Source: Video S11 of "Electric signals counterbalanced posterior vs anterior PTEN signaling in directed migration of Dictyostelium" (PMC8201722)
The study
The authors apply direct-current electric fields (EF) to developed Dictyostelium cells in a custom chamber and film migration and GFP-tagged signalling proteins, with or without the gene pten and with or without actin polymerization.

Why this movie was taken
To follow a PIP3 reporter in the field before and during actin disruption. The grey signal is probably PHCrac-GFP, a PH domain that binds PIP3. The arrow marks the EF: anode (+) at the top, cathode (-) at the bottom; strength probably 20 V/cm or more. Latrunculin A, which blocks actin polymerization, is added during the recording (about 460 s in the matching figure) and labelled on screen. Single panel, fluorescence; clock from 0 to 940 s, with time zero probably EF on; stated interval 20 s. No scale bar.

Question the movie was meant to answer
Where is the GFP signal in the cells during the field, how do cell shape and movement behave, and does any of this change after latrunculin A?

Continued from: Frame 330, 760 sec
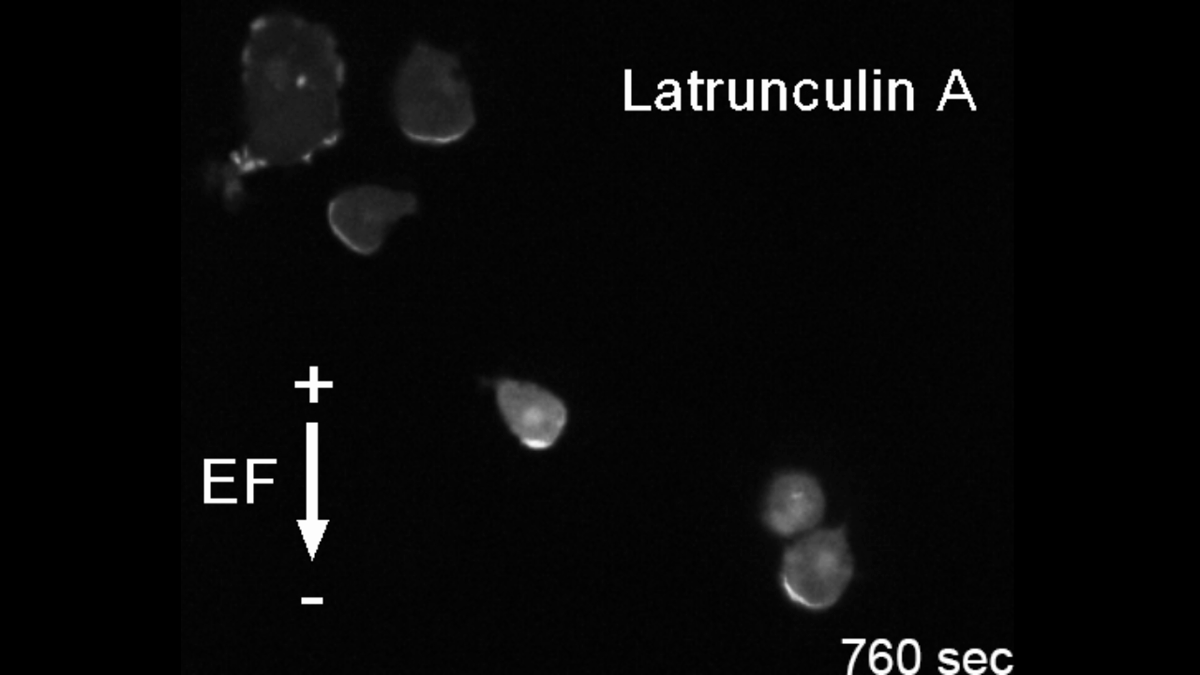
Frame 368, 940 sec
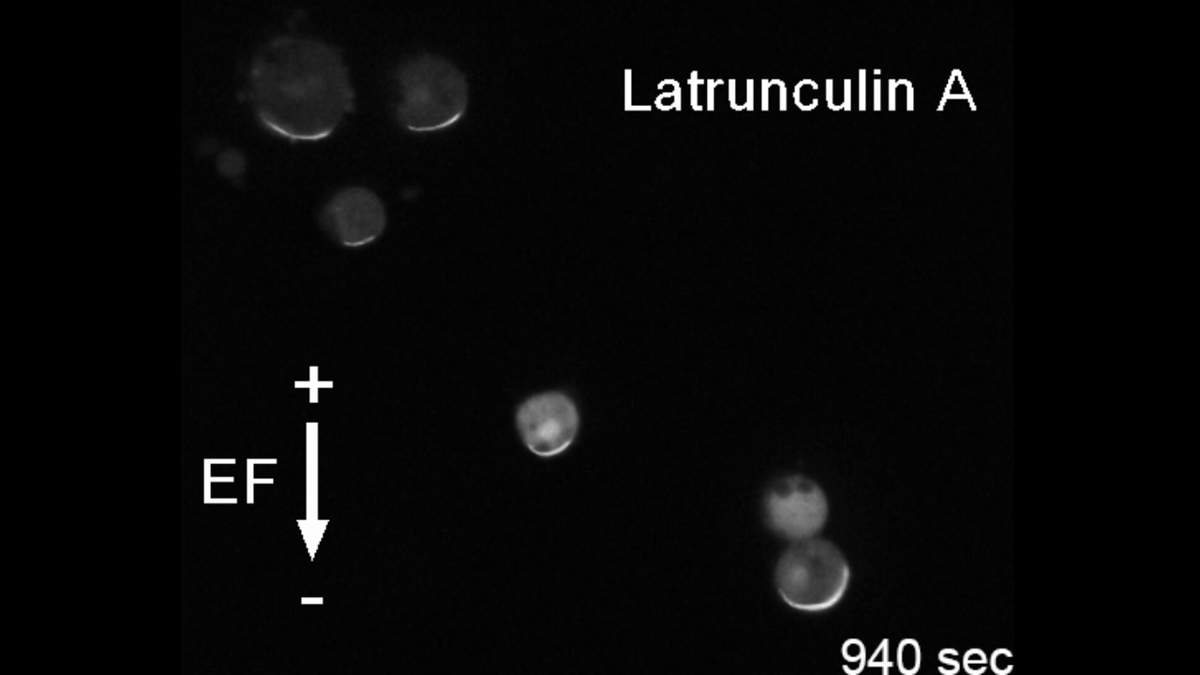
The field still directs PIP3 signalling after the amoebae have lost almost all crawling shape. They round up and stay nearly in place; the newest dim cell and the knobby cell lose their tapered ends, consistent with actin loss. Five of the six finish with a reporter crescent facing the cathode, and in every image from 780 s on the crescents of these five are centred within about 55 degrees of that direction.

These crescents are not frozen remnants. The broad cell's swings sideways at 800-840 s and returns cathodally, and the knobby cell's widens and shrinks. The angular cell's contracts to a short arc at 860-880 s, then spreads over more than half of its edge by 920 s. The large neighbour trades its marginal patches for one small cathodal crescent at 860 s, nearly loses it at 880 s, and has it back from 900 s. PI3K/PTEN signalling therefore probably keeps renewing PIP3 without protrusion. In other work, cells given latrunculin and caffeine without a field send PIP3 waves travelling round the membrane (PMC6432713), so here the field may bias where a self-organizing system settles, although no field reversal excludes polarity memory.

The oval cell shows a brief anodal crescent at 780 s, opposite its contact with the angular cell, then none. Contact might override the field there. Dark vacuoles appear in it from 860 s, perhaps contractile vacuoles still filling.

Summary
Dictyostelium amoebae crawl by coupling PI3K/PTEN signalling, which makes a PIP3-rich membrane patch, to actin polymerization that pushes the front. The reporter is probably PHCrac-GFP. In 15 images without a field, the cells crawled in different directions with the reporter mainly cytosolic and only brief, faint edge patches. The field began at 0 s. Until 160 s the cells still moved in conflicting directions, several continuing their earlier course, with only faint, short-lived reporter at an edge. By 180 s three cells had formed reporter-lined fronts facing the cathode, and they then advanced roughly three body lengths by 460 s. The broad cell, drifting anodally since before the field, turned cathodally only at 360 s. These fronts were rebuilt continually: they split, folded, faded and competed, so the field probably biases where PIP3 forms rather than fixing one patch.

Latrunculin A was announced at 460 s and the clock then jumped to 760 s. By then the cells were smoother and rounder and had barely travelled. By 940 s almost all were round, yet five of six carried a smooth cathodal PIP3 crescent. Patches still shifted, shrank and re-formed in between, so the signalling was active without visible crawling.

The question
The movie answers most of this. Before the field, and for almost 180 s in it, the reporter is mainly cytosolic. With actin intact it then lines mostly cathode-facing fronts while the cells change shape and migrate cathodally (180, 340 and 460 s). After latrunculin, pseudopods and migration are lost, but the crescents become smoother and stay on the cathodal side in five cells through all ten images (760-940 s). PIP3 polarity in the field therefore does not need pseudopods or, if the drug acted fully, actin polymerization. The 460–760 s gap hides how the response unfolded. The field-off baseline covers only actin-intact cells: there is no field-off or reversed-field test in latrunculin, so polarity memory is not excluded. Only six cells can be judged at the end. Marker and genotype remain probable, but bright nuclei and front crescents argue against myosin II. Confined crescents fit wild type, since the study's pten-null movie shows PHCrac around the whole membrane.

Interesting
1. Three separate cells gained clear cathodal PIP3 fronts within about 20 s, but only about 180 s after the field began, and the broad cell took 360 s. The field may need time to build a bias and to overcome existing polarity; in other work, directedness rises gradually over about 10 min (PMC6679393). The delay is clear here, but confidence in its cause is low to moderate. Measuring latency in many cells against their heading before the field, with reversals, would test this.

2. The oval cell was the only one without a crescent at 940 s, its cathodal side in contact with the angular cell, and at 780 s it briefly formed one on the opposite side. Contact may locally block PIP3 and override the field. Against this, its reporter persisted beside the neighbour at 400 and 420 s. Confidence is low, from one pair. Separating cells with a micropipette, or comparing many touching and isolated cells under latrunculin, would test this.

3. The angular cell's two PIP3 fronts swapped dominance from 280 to 340 s, while drug-treated cells ended with single crescents. Fronts may compete for shared components, with actin helping to split them. The swap is clear, but confidence in the mechanism is moderate at best. Imaging PIP3 and actin reporters together, then locally activating PI3K in one front, would test this.

